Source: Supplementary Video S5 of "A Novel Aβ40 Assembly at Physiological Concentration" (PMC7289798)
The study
The authors add fluorescently labelled amyloid-β peptide (Aβ40) to artificial lipid membranes on glass and use fluorescence imaging and atomic force microscopy to ask how lipid composition affects its binding and aggregation. There are no cells. Membranes of DLPC, a lipid with short 12-carbon chains, serve as a simplified model of thinned, damaged membrane; other lipids are used for comparison.

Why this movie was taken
It tests a low peptide concentration, 1 nM, on a DLPC membrane; other recordings use 100 nM. The peptide carries HiLyte Fluor 647 at its N-terminus, so bright signal in this single greyscale panel is labelled Aβ at or near the surface; the lipid itself is not labelled. Imaging is time-lapse TIRF (60x objective), which lights only a thin layer next to the glass. The legend says 24 h; the file has 10 frames with no clock. The methods give one image every 2 h, which does not fit 10 frames over 24 h exactly, so the frame interval is unsure. No scale bar is visible in the frames supplied.

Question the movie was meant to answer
How does the amount and arrangement of labelled Aβ on the membrane surface change, if at all, over the recording at this concentration?

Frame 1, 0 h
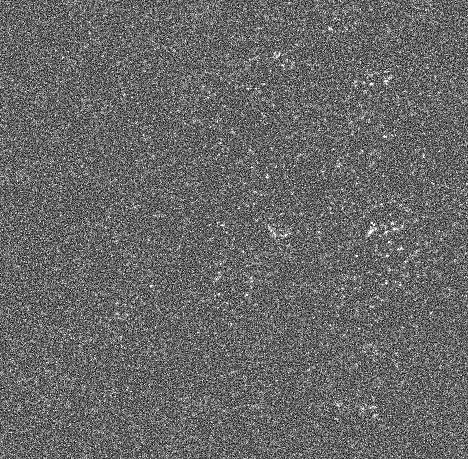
The system is a fluid DLPC bilayer on glass, facing a solution with a trace of Aβ40. DLPC's 12-carbon chains make a thin membrane with a neutral, zwitterionic surface. Aβ40 has a polar N-terminal part, which carries the dye here, and a hydrophobic C-terminal part that can insert among lipid chains. In other work, membranes can concentrate Aβ and seed oligomers or fibrils, while 1 nM is well below the levels at which Aβ40 usually aggregates in solution. The experiment therefore asks whether a thin bilayer can gather so little peptide into lasting deposits, or whether binding stays sparse and reversible.

At this first time point the membrane holds little detectable Aβ. Most of the surface is barely distinguishable from camera noise, so single bound or passing peptides cannot be counted reliably. A few clusters stand out: a short curved string near the middle, a broken, irregular group beside it, and scattered puncta. Labelled peptide is therefore already unevenly distributed, perhaps held at bilayer defects or exposed glass, or delivered as preformed small aggregates. These shapes alone do not establish fibrils. Clusters are commoner on one side, but uneven illumination could contribute, and the unlabelled lipid leaves membrane continuity unknown.

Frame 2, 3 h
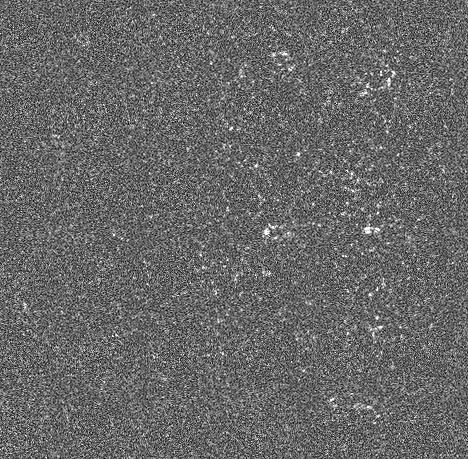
Aβ stays sparse on the DLPC, but the places that held it at 0 h keep it and mostly gain more, so these are lasting sites rather than chance landings. Labelled peptide is again found at the central site, its irregular neighbour and three or so other groups. The upper-right group now shows as partial arcs, and the group to its left as a short curve with specks around it. The curved string at the centre is now mainly a compact bright spot with fainter specks beside it, and the neighbouring group has condensed into a short, bright patch. A rigid, firmly anchored fibril would be unlikely to change shape like this. Probably these are loose assemblies that shift or exchange peptide at sticky spots such as bilayer defects.

Isolated puncta have become clearly more numerous between the sites, hinting at capture from solution, although the noisier first image may exaggerate the rise. The membrane between them remains close to noise, and one interval cannot separate slow accumulation from binding and release.

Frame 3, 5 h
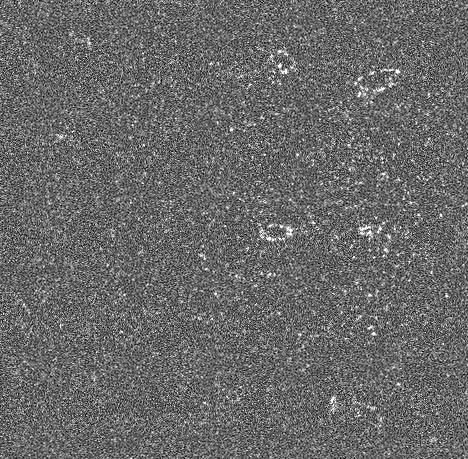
Aβ now marks closed outlines at three of its lasting sites instead of packing into them: the central group has become a beaded oval around a dim interior, the group toward the upper right forms a larger, elongated loop, and a smaller ring has appeared to the left of that loop. The partial arcs seen at 3 h lie roughly along these outlines, so peptide may be filling in rims that were already there, or the rims may be forming and widening now. Probably the rims are edges of bilayer holes or patches, where disordered, strongly curved lipid exposes hydrophobic chains to the peptide's C-terminal part; a flexible chain of aggregates closing into a loop is also possible. Defocus can make rings, but these differ in size and shape.

The bright patch beside the central site has meanwhile loosened into fragments spread over a slightly longer stretch, so the condensation noted at 3 h was not a lasting trend. About three in ten isolated puncta reappear in place from 3 h while others are lost or new, so much of this binding is probably brief, and the number of puncta rises only slightly. The intervening membrane stays near noise.

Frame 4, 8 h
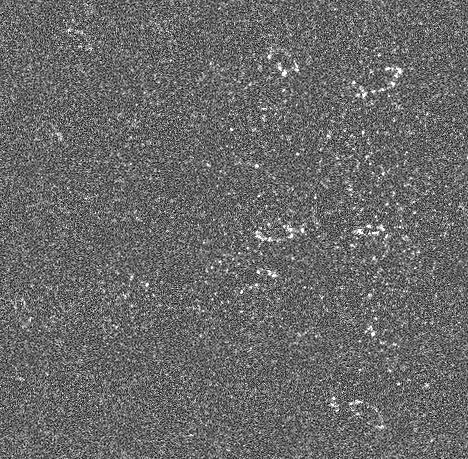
Aβ outlines are widening as well as rearranging. The central oval has lost much of its upper side, becoming an open arc with a short spur, and its two ends now lie about 15 to 20% farther apart than at 5 h. The neighbouring fragments have also spread along a longer line. The upper-right loop has a gap along its upper edge while its lower and right sides remain. A fixed rim occupied patchily would explain the gaps but not ends that move apart. Probably a bilayer edge is advancing with peptide on it, or a closed chain of aggregates is lengthening; uneven binding along either would leave gaps. Signal near the noise could exaggerate the gaps.

Elsewhere, faint specks below the central site have become a short bright chain, and the partial arc at the lower right is now longer and more continuous, so local gathering continues. Isolated puncta are more numerous, and about a third stay in place from 5 h, so binding is not all short-lived. No general coating of the membrane is evident.

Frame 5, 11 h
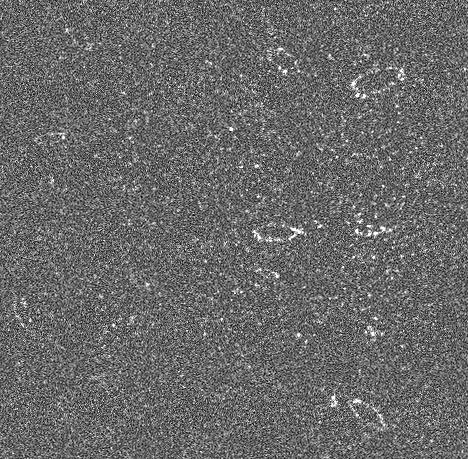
Aβ again outlines closed rims at several of its sites while the central one keeps growing. The central arc is once more an almost complete oval, about 15 to 20% longer than at 8 h, with its spur drawn into a pointed junction. Its neighbour has lengthened too as a row of separated beads. The upper-right loop regains peptide along its left end and faintly along its upper edge, while its lower edge thins, with little change in length. The lower-right arc has become a narrow, nearly complete loop. Two things therefore seem to be happening together: peptide comes and goes along each rim, and some rims expand. A spreading bilayer edge that keeps gathering peptide fits both, but so would anchored closed chains that lengthen and exchange material.

Gathering is not uniform. The short chain below the central site has faded, while a left-hand site now carries a short line. Two bright isolated puncta persist, yet the membrane between sites shows no clear build-up.

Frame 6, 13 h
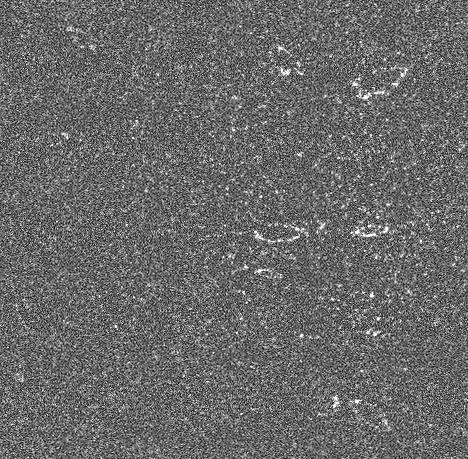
Aβ keeps redistributing among the same sites without a clear net gain, while the loops go on enlarging slightly. The central oval, the upper-right loop and the lower-right loop are each roughly 5% or more longer than at 11 h. At the oval, peptide still lines the lower rim almost continuously, while the pointed junction at its right end has weakened and a small group just beyond that end stands out. The neighbouring irregular group now traces a narrow, nearly closed loop, and the chain below the central site is back as a short arc. The lower-right loop, by contrast, has broken into faint fragments, although the bright cluster beside it remains. That contrast makes a simple focus or illumination change an unlikely explanation there.

Probably peptide binds, leaves or shifts along slowly spreading edges or lengthening chains, so each site empties and refills in part; bleaching could add to losses but not produce the regains. Of the two bright isolated puncta noted at 11 h, one is no longer distinct while the other remains, somewhat dimmer, so binding lifetimes vary. The intervening membrane remains uncoated.

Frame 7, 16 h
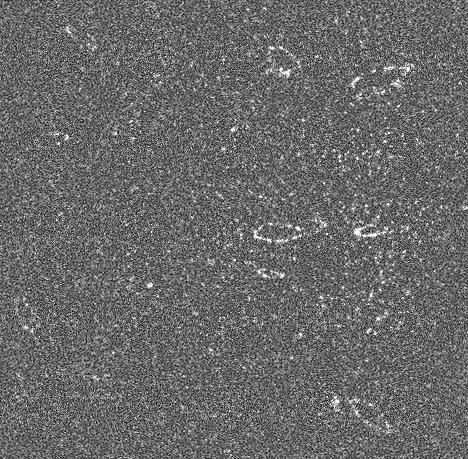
Aβ refills rims that had partly emptied while thinning on others, so the peptide is still being redistributed among lasting sites. The lower-right loop, broken at 13 h, is again traced along nearly the same outline, and the central oval has regained peptide on its upper side; both are at most slightly longer. The upper-right loop has instead lost much of its continuous lower edge while its upper edge and left end strengthen. Recovery close to old outlines over one interval supports rims that outlast their peptide, even though they enlarge over longer times.

The ring left of the upper-right loop, present since 5 h, regains peptide along its top and right side, with its bright lower cluster still in place. Beyond the oval's right end, beads now form a faint line leading away from it. A bright punctum left of centre is distinct again where one stood at 8 and 11 h, so some spots probably bind peptide repeatedly. Puncta are also more numerous than at 13 h, but about as many as at 8 h, so this shows no sustained accumulation, and no general coating is evident.

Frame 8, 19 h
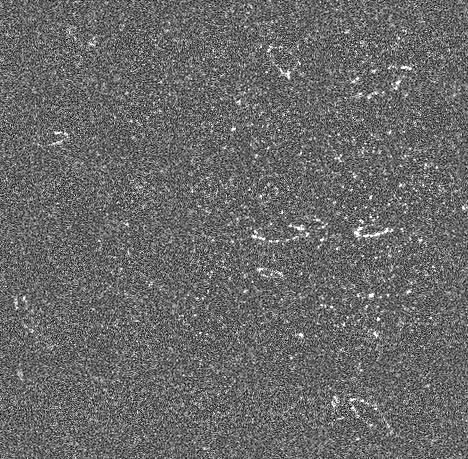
Aβ is still being redistributed among its lasting sites, and one of them changes shape. At the ring left of the upper-right loop, the bright lower cluster now forms a pointed junction with two arms rising from it, where a flatter group lay at 16 h. Patchy refilling of an unchanged edge does not easily explain that; a bilayer edge that itself moves, or flexible chains of aggregates shifting between anchored points, probably contributes.

The upper-right loop is broken into short stretches, although they still mark out a slightly larger loop than at 16 h. The central oval keeps its length but has again lost most of its upper side, while peptide persists along its lower rim and gathers at its right end into a brighter, hooked group. Its right-hand neighbour likewise keeps its left end and lower edge. The far-left short line has become a small hairpin, so local gathering continues there.

The bright punctum left of centre has almost gone, while some long-lived puncta on the right brighten, including one above the lower-right loop. The membrane remains largely uncoated.

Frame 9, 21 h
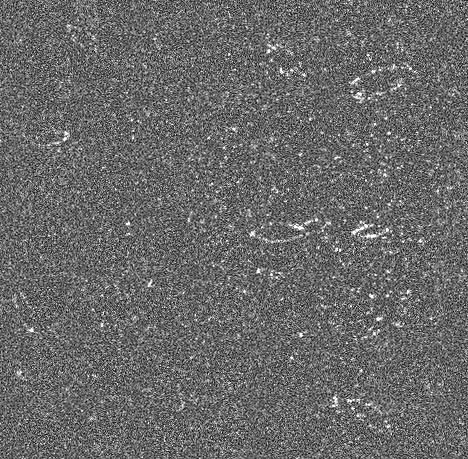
Aβ keeps shifting among its established sites, with losses at some and regains at others, and the two largest outlines widen a little more. Labelled peptide again traces most of the upper-right loop as a beaded outline and gathers into a compact cluster at its lower left end, where little stood out at 19 h. This loop and the central oval are each some 5 to 10% longer than at 19 h. The oval keeps its thin lower rim and both ends, and from the hook at its right end a clear line of peptide now arches away beyond it, along the faint beads seen there at 16 h. Its right-hand neighbour regains an upper edge while its lower edge shortens.

The pointed junction with two arms at the ring left of the upper-right loop has gone, leaving separate short groups, so that arrangement was temporary. Flexible chains that shift or break up, or a mobile bilayer edge losing and regaining peptide, could explain this.

The far-left hairpin has lost most of its upper arm, and the chain below the central site is reduced to a few spots. Several isolated puncta persist and one strengthens left of centre, but the membrane between sites remains uncoated.

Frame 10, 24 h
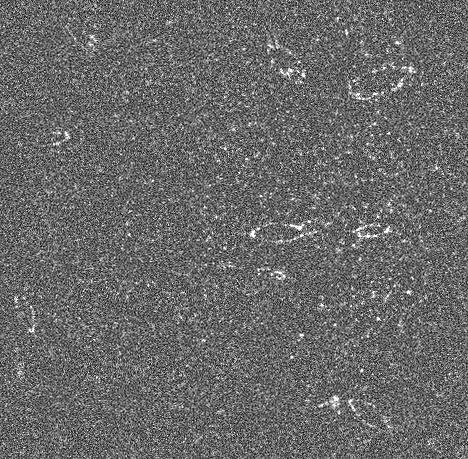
Aβ once more traces nearly complete outlines at several lasting sites at once. It has regained the upper side of the central oval, closed the neighbouring group into a small loop and spread along the upper-right loop's lower edge, where it was clustered at 21 h. The lower-right loop regains its lower-left edge, and the cluster beside it is at its brightest. The far-left hairpin has its upper arm again but a shorter lower tail. Shared sharpening could reflect slightly better focus, but the punctum left of centre has faded, so local exchange probably contributes too. The ring left of the upper-right loop is partly outlined again. Rims that outlast their peptide, with changing occupancy, fit best, though their nature remains unproven.

Over the recording, Aβ at 1 nM has gone from a few clusters to several recurring outlines that grew: between 5 and 24 h the clear loops lengthened about 1.3 to 1.8 times, mostly before about 16 h, without the sites moving apart. Isolated puncta rose until about 8 h and then changed little. The DLPC between sites never became coated.

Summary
The system is labelled Aβ40 at 1 nM meeting a thin, neutral DLPC bilayer, where the peptide collects at a few places and leaves most of the membrane near noise. At 0 h it marks only clusters and puncta. By 5 h it outlines a central oval, an upper-right loop and a smaller ring between them and the top, and by 11 to 13 h it also traces a loop at the lower right and a narrow one beside the oval.

Two processes then run together. The outlines enlarge: from 5 to 24 h the clear loops lengthen about 1.3 to 1.8 times, quickly at first and slowly after about 16 h, and the oval's enclosed area roughly doubles. Meanwhile bright stretches come and go along them: at 19 h the oval lacks most of its upper side and the upper-right loop is broken, but by 24 h both are nearly complete. Probably Aβ binds reversibly along bilayer edges that slowly move outward, or in closed chains of small aggregates that lengthen.

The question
Yes, the arrangement changes clearly, and loops of Aβ form within the day even at 1 nM. Sparse clusters at 0 h become outlines by 5 h that persist and grow. The amount of labelled Aβ also rises locally, mostly over the first 8 h: isolated puncta become several times more numerous, although the noisier first image may exaggerate this, and then level off. Only about a third of isolated puncta reappear in place from one image to the next, far more than chance, so some spots hold peptide for hours while much binding is brief or too dim to follow. In other work, Aβ42 aggregates formed at 10 nM on other bilayers also left the surface again [PMC7036922]. No general coating forms. Total bound peptide cannot be given in absolute terms, with uneven illumination, possible bleaching and focus changes. The frames do not identify fibrils, and the uncertain interval prevents reliable rates.

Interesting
1. At least five outlines enlarge over the same period, whatever their shape, while their centres stay put, so a focus or magnification change is not the cause. Bilayer holes or patches could be spreading, with or without help from Aβ, or closed aggregate chains could be growing. The paper's other DLPC recording likewise shows loops that enlarge, brighter and more continuous than here, and later break up; near its end signal spreads over the surface but leaves dark areas where loops had been. That suggests a loop encloses a different kind of surface, and favours an edge. I am confident of the enlargement but not its cause. Labelling the lipid and repeating without peptide, or with unlabelled peptide, with AFM of the same sites, would test this.

2. Loop interiors hold no more peptide than the surroundings. Aβ may favour an edge or line over both flat surfaces; another membrane-active peptide, Pep-1, attacks bilayer patches preferentially at their boundaries [PMC12735085]. The pattern is clear; edge preference is a guess. Deliberately patterned bilayer edges would test it.

3. The central oval's right end develops a junction by 11 h, with a faint line of beads beyond it at 16 h that becomes a clear arching line at 21 h. A second rim could be forming or joining it. Confidence is moderate; faster, dual-colour imaging of lipid and peptide could distinguish these.

